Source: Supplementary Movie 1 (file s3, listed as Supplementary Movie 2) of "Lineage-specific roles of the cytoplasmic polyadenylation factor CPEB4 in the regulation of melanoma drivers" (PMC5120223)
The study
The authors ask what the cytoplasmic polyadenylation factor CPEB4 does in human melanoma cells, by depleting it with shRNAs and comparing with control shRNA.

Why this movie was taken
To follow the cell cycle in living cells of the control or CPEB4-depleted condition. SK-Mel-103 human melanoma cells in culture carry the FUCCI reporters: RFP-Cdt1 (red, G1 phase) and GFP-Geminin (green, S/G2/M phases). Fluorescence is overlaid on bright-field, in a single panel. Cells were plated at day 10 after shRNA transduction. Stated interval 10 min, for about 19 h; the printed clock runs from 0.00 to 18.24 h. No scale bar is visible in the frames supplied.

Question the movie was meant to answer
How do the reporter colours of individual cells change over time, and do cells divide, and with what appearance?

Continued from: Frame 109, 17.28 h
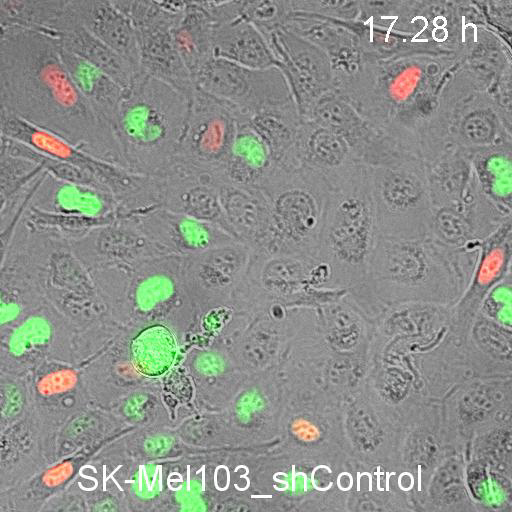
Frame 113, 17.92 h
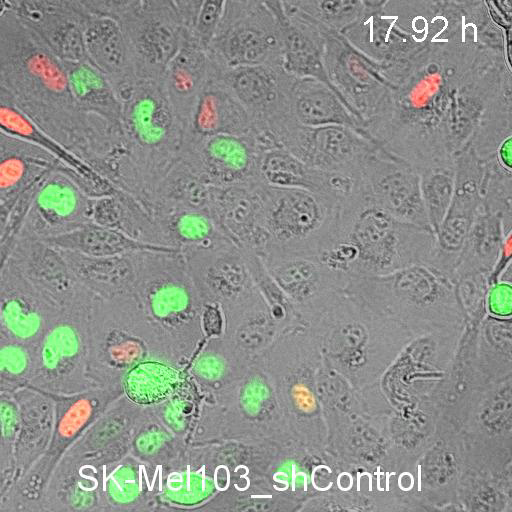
The giant cell is still arrested about 5.4 h after envelope breakdown, while the second fragment it shed loses its contents, as the first lobe did. Geminin fades from this vesiculated fragment between 17.28 and 17.60 h and is not visible by 17.76 h, yet it stays bright throughout the main body. Local membrane leakage or drainage of cytoplasm is more likely than cell-wide APC/C activation. The thread I called broken-looking persists as a thin, beaded tether, so separation is incomplete. The body is drawn into a teardrop toward this anchored site, and the retained Geminin argues against its lysis so far. Beside it, the Cdt1 signal emerges as a nucleus with its own perinuclear vesicles, supporting a separate G1 cell.

Two cells with indented or bilobed nuclei enter mitosis together: Geminin spreads through their contracting bodies by 17.60 h, and both are round by 17.76 h. Another Geminin-positive cell contracts by 17.92 h, probably following them. One double-positive nucleus shifts toward Geminin, consistent with S-phase entry.

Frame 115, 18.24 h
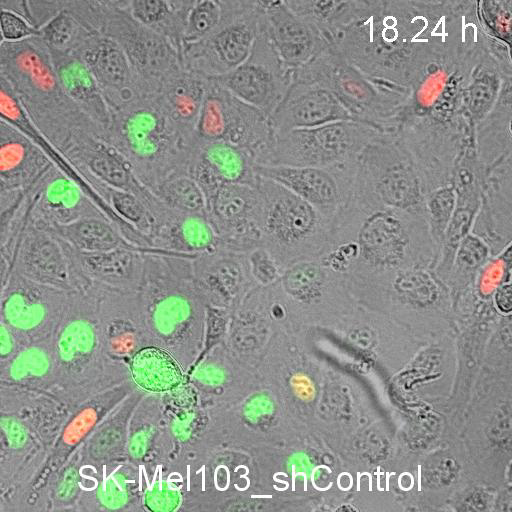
The giant cell ends the movie still in its abnormal mitosis, nearly 6 h after envelope breakdown. Bright Geminin fills its body as it goes from round to ovoid and tapers toward its tether, so neither APC/C-driven clearance nor whole-cell lysis is evident. A pale, vesiculated mass with faint Geminin remains beside it, probably what is left of its first lobe. The Geminin-negative fragment at the end of the tether is now flattening and elongating, which suggests an intact, adhesive cortex. That weakens my earlier idea of leakage or apoptotic fragmentation: it may be a viable cytoplast or, less likely, a small daughter from a failed division, though its DNA is not visible.

Ordinary mitosis continues. One edge cell still holds Geminin at 18.08 h, and by 18.24 h a Geminin-negative round body lies there, probably the same cell or a daughter after APC/C activation. The other edge cell leaves view, its outcome unknown. The contracting cell has rounded and retains Geminin, while the double-positive nucleus remains double-positive.

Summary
Each melanoma cell runs its own cycle, timed by regulated protein destruction. In known FUCCI behaviour, SCF-Skp2 removes Cdt1 around S-phase entry, while Geminin builds up until APC/C destroys it at mitotic exit. The movie fits this. Several double-positive nuclei shifted toward Geminin over hours. Mitosis was far quicker: Geminin spread from nucleus to cytoplasm, probably at envelope breakdown, the cell rounded on retraction fibres, and Geminin usually vanished within about 20–65 min, with cleavage close by. Roughly thirty divisions were seen, some in cells without visible reporter; clear ones fell at 1.12, 5.60, 6.88, 11.04, 11.84, 14.56 and 16.48 h, and daughters soon respread, initially without visible Cdt1. One giant cell differed. Its nucleus, two to three times the area of others, carried both reporters at 4.96 h and lost Cdt1 by 7.84 h. It entered mitosis around 12.48 h, blebbed, put out two lobes that each lost Geminin (by 14.72 and 17.76 h), and still held Geminin in its body at 18.24 h, probably because APC/C remained inhibited. Its neighbours kept dividing.

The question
The movie answers this partly. Cells do divide, usually promptly and into two similar daughters. The 4.96–5.60 h frames show nuclear Geminin, whole-cell Geminin, then two Geminin-negative daughters; 14.40–14.56 h repeats the abrupt loss. Double-positive nuclei shifting toward Geminin show the G1/S transition. Return of Cdt1 in known daughters was not traced, so no complete cycle was followed, and some exits lacked resolved daughters. The giant cell, followed from G1/S into mitosis, is the clear exception. The companion file carries the shCPEB4 label although it is listed as the control, so the files were very probably swapped and these are control cells. In that companion field almost every labelled cell stayed Cdt1-positive (about 9–12 Cdt1 against 0–1 Geminin-only nuclei at most times, versus 3–12 and 7–21 here), and its clearest mitosis held Geminin for about 1 h in an abnormal, three-lobed body. This fits CPEB4 supporting S-phase entry and perhaps normal mitosis, but rests on one field each.

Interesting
1. The giant cell stayed in apparent mitosis for nearly 6 h, even though this is the control. Extra chromosomes or centrosomes could be sustaining checkpoint signalling; in cells lacking centrosomes, mitotic delay is enforced by the checkpoint through MPS1 (PMC11296703). The long delay is clear; its cause is a guess from one cell. Chromatin and centrosome labels, plus an Mps1 inhibitor to silence the checkpoint, would test it.

2. Both lobes shed by the giant lost Geminin while the main body stayed bright, and the second then began flattening. They may be viable cytoplasts, leaking fragments or, less likely, small daughters. I am moderately sure they separated abnormally, but not what they are. A DNA dye, a membrane-integrity dye and longer imaging would distinguish these.

3. Vesicle clusters sit beside indented nuclei in both Cdt1- and Geminin-positive cells, so the shape is not limited to one phase. They could be endolysosomes or melanosome-related organelles pressing on the nucleus. The association is fairly clear; pressure as the cause is uncertain, since lobed nuclei may have other origins. LAMP1, PMEL and lamin labelling, with vesicle dispersal, would test it.

